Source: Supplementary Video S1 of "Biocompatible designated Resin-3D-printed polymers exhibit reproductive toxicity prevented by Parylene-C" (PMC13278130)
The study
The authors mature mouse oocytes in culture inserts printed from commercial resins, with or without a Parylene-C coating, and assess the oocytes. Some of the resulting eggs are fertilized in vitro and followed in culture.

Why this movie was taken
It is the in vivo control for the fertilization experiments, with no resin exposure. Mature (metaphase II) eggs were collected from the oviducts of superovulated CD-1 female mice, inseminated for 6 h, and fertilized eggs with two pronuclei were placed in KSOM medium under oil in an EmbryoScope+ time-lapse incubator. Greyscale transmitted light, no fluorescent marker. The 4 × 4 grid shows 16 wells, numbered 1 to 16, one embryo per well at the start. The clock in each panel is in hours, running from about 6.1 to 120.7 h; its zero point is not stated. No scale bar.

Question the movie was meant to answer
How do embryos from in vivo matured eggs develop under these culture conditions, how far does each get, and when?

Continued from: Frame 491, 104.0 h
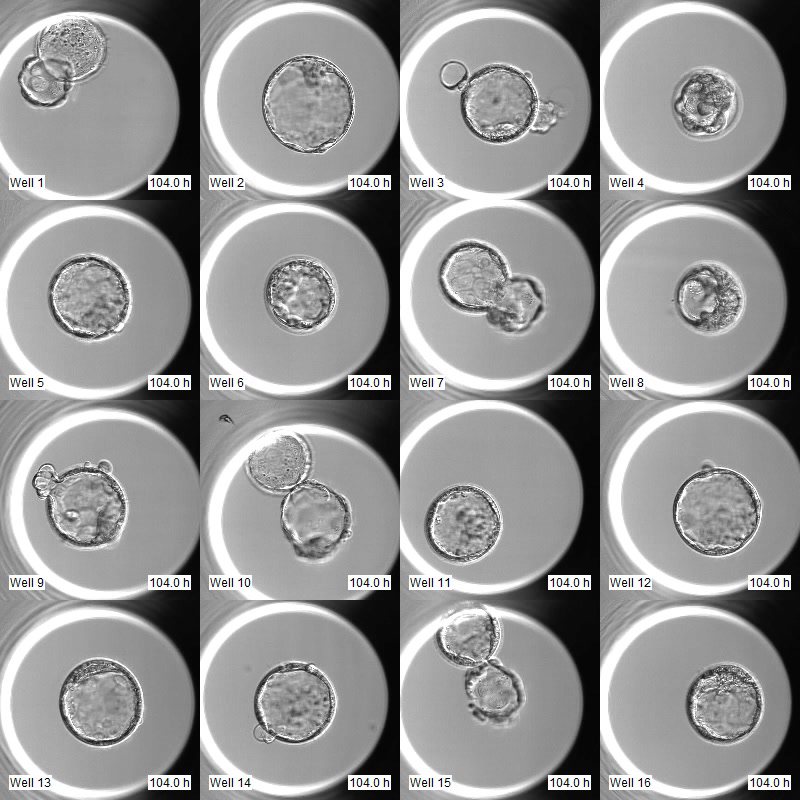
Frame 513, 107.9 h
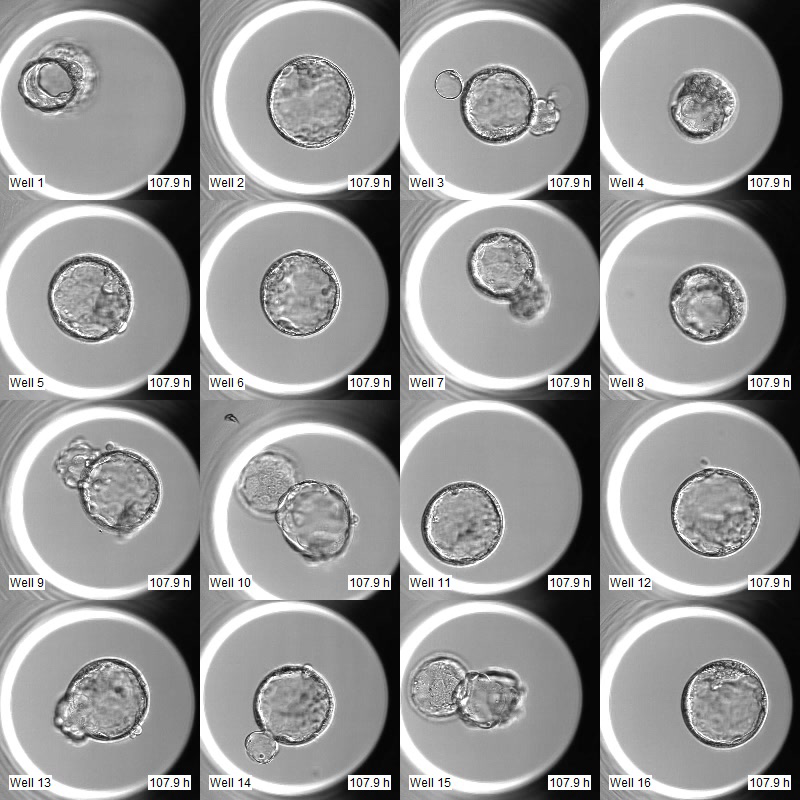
The blastocysts are alternating between pumping and leaking, and herniation spreads where the trophectoderm is pressurised. Well 13 fits its zona through 106.7 h, apart from a tiny vesicle from about 105.9 h. By 107.2 h it has pushed out a broad lobe on another side, which is crumpled by 107.9 h. That speed suggests fluid and cells forced through a newly yielding opening, probably without any burst of growth.

Several embryos leak when full. Well 2 pushes out a tiny vesicle until 104.9 h and contracts by 105.2 h, the vesicle gone. Well 14's vesicle grows to 104.7 h, is abruptly smaller at 105.1 h as the embryo contracts, then regrows, and well 12's shrinks as that embryo contracts by 105.9 h. Well 5's vesicle swells by 105.9 h and recedes again, while well 9's protrusions become a multi-lobed cluster.

Well 7 shows that early escape can falter: its outer sac loses its clear space and becomes a small, dense mass, while the part inside pulls from the zona at 106.7 h and refills by 107.9 h. A leak into the medium, emptying connected cavities, would explain both.

Wells 6, 8 and 16 re-expand, so their epithelia probably resealed; well 4 remains contracted. In well 1 the parts overlap, so progress cannot be judged.

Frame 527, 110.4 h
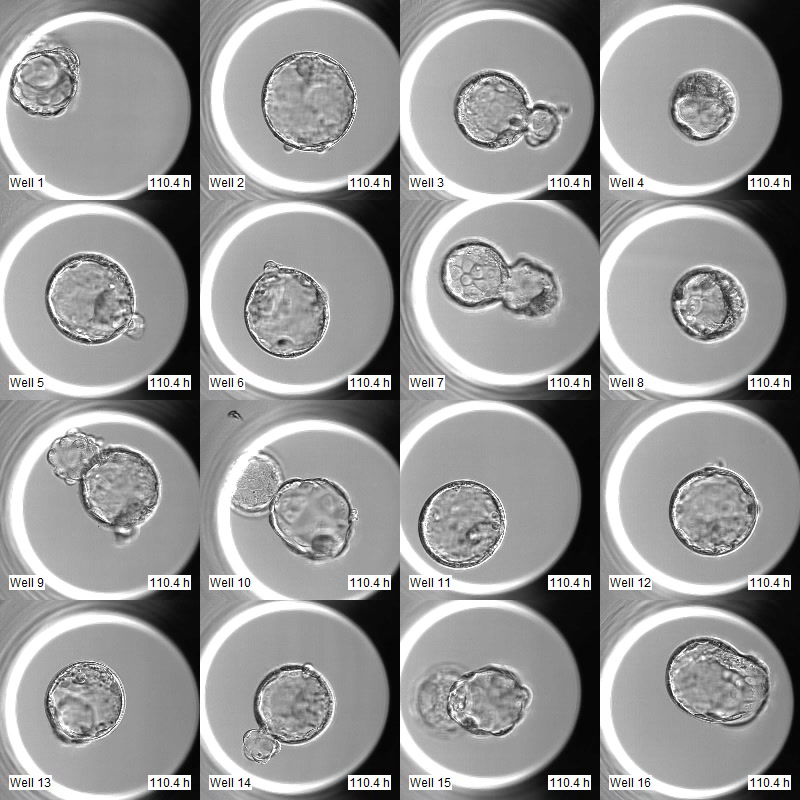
The blastocysts keep rebuilding pressure, and it now drives large exits as well as small hernias. Well 7's dense outer sac steadily regains a fluid space and enlarges from 108.2 h, so its earlier collapse was a reversible leak. A dense cluster at the sac's far end is probably inner cell mass already outside, while polygonal trophectoderm cells line the part still held by the zona. The outer parts of wells 10 and 15 also expand; well 10's keeps its dense cluster.

Well 16 still fits its zona at 109.5 h but has a broad lobe outside by 110.0 h, again faster than growth would explain. Well 2's protrusion returns and one appears on well 6 by 109.3 h, and well 5's returns.

Leaks continue. Well 8, nearly filling its zona until 109.7 h, contracts within about ten minutes, and well 4 remains contracted. Well 3's lobed hernia becomes a smooth sac by 109.7 h, then shrinks by 110.0 h, probably as fluid escapes or returns inside. In well 13 the outside lobe slides across the embryo's outline from 109.0 h and lies over it as a ring by 109.7 h, so it has rotated into overlap rather than withdrawn.

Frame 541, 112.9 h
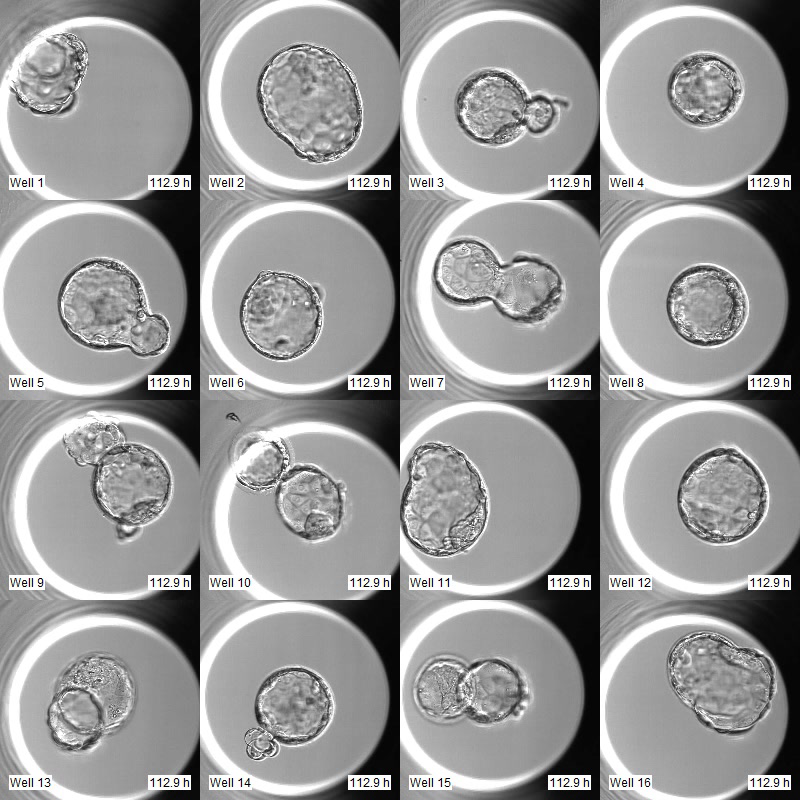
Hatching now divides between wide exits and narrow hernias, probably according to how the zona yields. Well 2 goes from round at 111.1 h to a broad oval by 111.6 h. Well 11 shows only a small bump at 111.6 to 112.0 h, then bulges into a bean shape by 112.5 h. With well 16, these suggest wide openings that let much of the trophectoderm out without a tight waist. Well 5's recurrent vesicle instead becomes a fluid-filled sac on a neck, so a reversible hernia can turn into a substantial exit.

Leaks still reverse gains. Both parts of well 10 shrink together between 112.0 and 112.5 h, as expected if their cavities connect. In well 3 the sac and the embryo also shrink together by 112.5 h, the embryo pulling away from its zona. Well 12 becomes pear-shaped at 112.0 h but is rounder and smaller by 112.5 h. Well 14's hernia crumples. Meanwhile, well 7's outer sac keeps filling, and wells 4 and 8 re-expand.

In well 13 the outer part still overlaps the part within the zona and enlarges, so its escape goes on.

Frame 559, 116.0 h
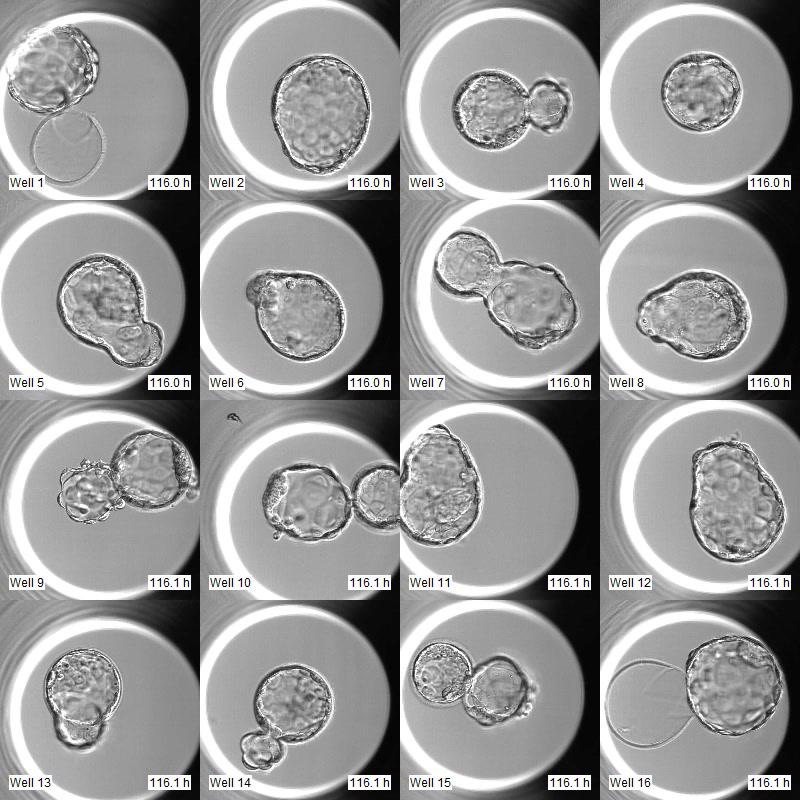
Two blastocysts have now fully or almost fully hatched. Well 16 slides out of its zona between 113.4 and 114.5 h, leaving an empty, thin shell against a rounded, expanded embryo. Only about 4.5 h have passed since its first broad lobe, which supports the wide-opening route. An empty zona appears beside well 1 between 115.5 and 116.0 h, though it may have been vacated earlier while hidden.

Exits widen elsewhere. Well 8, repeatedly collapsed before, goes from round at 115.0 h to a small bump at 115.5 h and a pear shape at 116.0 h, so its epithelium can still build enough pressure to herniate. Well 12 elongates, well 5's neck broadens, and well 7's outer sac keeps filling.

Well 6's clear vesicle grows until 114.5 h and recedes, then a dense lobe emerges there by 116.0 h, probably cells following fluid through the same weak spot. Well 2 shrinks briefly at 113.9 h and refills; well 9's outer sac crumples after 115.5 h, so leaks continue.

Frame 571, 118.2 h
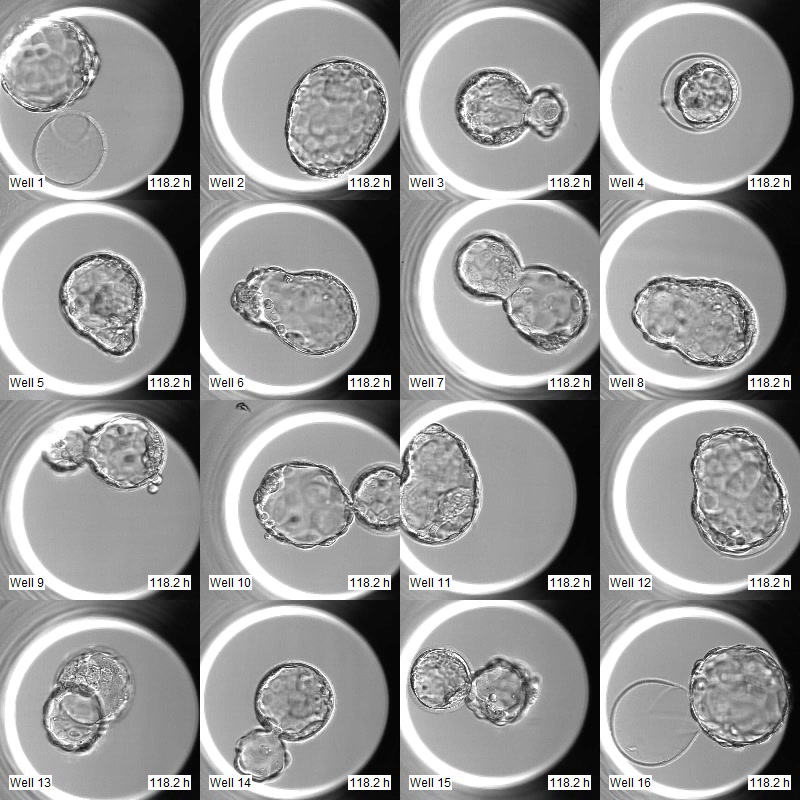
The blastocysts are still turning fluid pressure into exits, and well 4 shows how easily that pressure is lost. Slowest to cavitate, well 4 fills its zona and pushes out a small vesicle by 117.5 h. It has collapsed by 118.2 h, within about 0.4 h of last being full, leaving a gap all along one side. The trophectoderm probably leaked, perhaps where the hernia strained it, though a junction could have failed elsewhere.

Openings widen in well 8, now a broad peanut, and in well 6, where a dense cell cluster leads and the cavity follows through a broadening neck. That cluster could be inner cell mass or crowded trophectoderm. In well 12, a thin zona rim now stands clear of one end, suggesting the embryo is withdrawing from it.

Well 14's crumpled hernia refills into a larger sac. Well 5's sac shrinks by 117.5 h, leaving a tapered end, and well 3's shrinks too. Hatched embryos 1 and 16 stay expanded, so their epithelia hold fluid without the zona.

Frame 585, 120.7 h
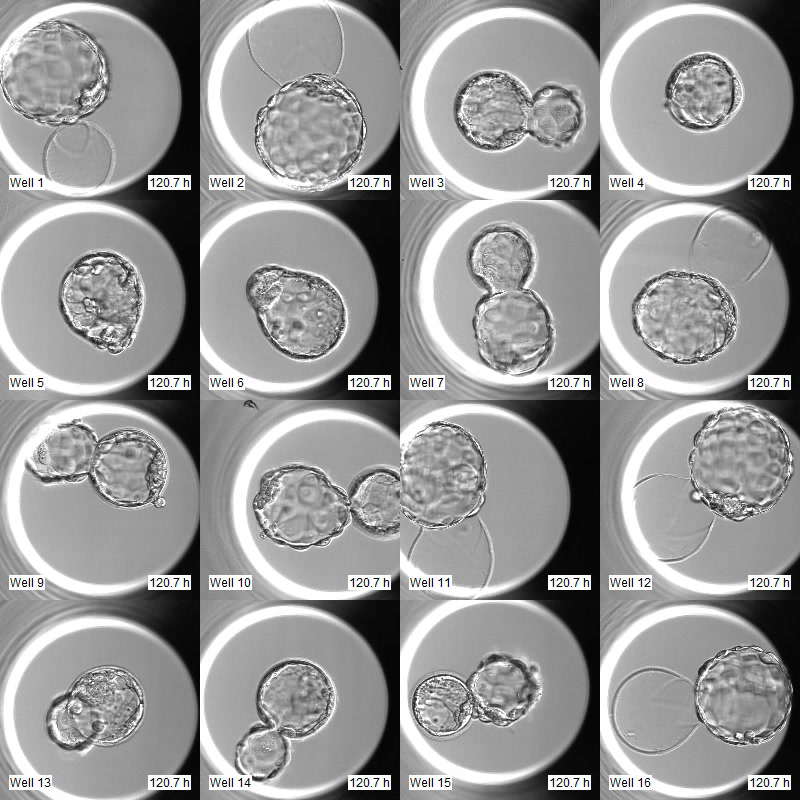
The blastocysts with wide openings now finish hatching: well 12 slips out between 118.7 and 119.1 h, well 8 by 119.4 h, well 2 by 119.8 h and well 11 by 120.3 h, each leaving an empty zona. These exits follow hours of slow bulging but finish within about 20 to 40 minutes, so escape probably snaps to completion once most of the trophectoderm is outside and its tension can pull the rest through. In wells 8 and 12 a dense cluster, probably inner cell mass, faces the vacated zona and seems to have left late.

Narrow-necked embryos remain held, including 10 and 15, which began herniating more than 40 h ago; an early start therefore does not ensure early escape. It does not rule it out either: well 1, already free, also began with a small bulge and a lobed sac, and its zona is much less stretched than those of 2 and 16.

Well 6 contracts by 119.1 h and partly refills by 120.7 h, well 4 has only partly refilled, and the outer sacs of 3 and 9 expand, while well 5 looks crumpled.

By the last frame all 16 embryos have formed blastocysts, and six (1, 2, 8, 11, 12 and 16) have left their zonae.

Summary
Fertilized mouse eggs divide without growing, stick together, and then build a pumping epithelium that swells the embryo and pushes it from its zona. All 16 were one-celled from 6.1 to 16.0 h; 15 cleaved within about 1.3 h of one another (16.2 to 17.5 h) and well 9 at 20.5 h. After a long second cycle (median about 21.6 h), in which mouse genome activation generally occurs, the second division ran from 36.4 to about 41 h. Third cleavage ran from about 47.4 h (well 10) to 54.8 h (well 4). Nearly all had compacted by 69.9 h, though some compacted embryos came apart briefly, probably as their cells rounded up to divide.

Cavities opened from about 71 h (well 10) to 94 to 95 h (well 4), as trophectoderm sealed and pumped fluid inward. Blastocysts then swelled over hours, thinned their zonae, and repeatedly collapsed within minutes and refilled, probably through brief junction leaks. Herniation began at about 77 h in well 10. Well 16 escaped by 114.1 h and an empty zona beside well 1 was visible by 116.0 h; wells 12, 8, 2 and 11 followed by 120.3 h.

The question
All 16 embryos reached blastocyst. At 120.7 h, six are out of their zonae (1, 2, 8, 11, 12, 16), nine are partly out or herniating, and well 4 remains essentially inside.

The movie answers clearly how far each embryo got, and when for most steps: embryos that began almost in step were some 7 h apart by third cleavage and about 23 h apart by cavitation. Timing stays uncertain where overlap hides divisions and the vacating of well 1's zona, and the clock's zero is unstated. Embryo quality, lineage allocation and implantation potential are not shown, and 16 embryos may not represent the whole control group.

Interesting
1. Early herniation did not ensure early escape. Wells 10 and 15 breached by 79 h yet remain held by narrow necks, whereas wells 2, 11, 12 and 16 expanded first and left by broad openings; the shed zonae of 2 and 16 are clearly enlarged. Well 1 is an exception: it began with a small bulge at about 93 h, yet left a little-stretched zona by 116 h. Opening size is a plausible cause: in mouse morulae, 10 µm laser holes lowered complete hatching and 20 µm holes raised it [PMC3606362], and some narrow figure-of-eight hatchers later widened their opening and escaped [PMC5383253]. Moderate confidence in the pattern, low in the cause here. Test: measure opening width against escape time in many embryos.

2. Collapse and herniation seem coupled. Hernias in wells 5, 10 and 14 withdrew or shrank as the embryo contracted and came back after refilling; wells 2, 4 and 10 contracted within about an hour of pushing out a new vesicle. Hernias are probably pressure-driven, and their strain may open junctions, although embryos are also fullest, and so likeliest to leak, just then. Moderate confidence in the first, low in the second. Test: image ZO-1 and histone reporters with fluorescent dextran, and vary pumping with ouabain.

3. Cavitation was only loosely tied to cleavage speed. Embryos early at third cleavage tended to cavitate early, but weakly (rank correlation about 0.44, 16 embryos, not significant). Well 8, in the later half at second and third cleavage, was fourth to cavitate. Cavitation may follow a clock partly independent of cell number, as in myosin II mutants that form fluid spaces on time despite failed divisions [PMC8096435]. Low confidence. Test: track nuclei to cavitation in many embryos.

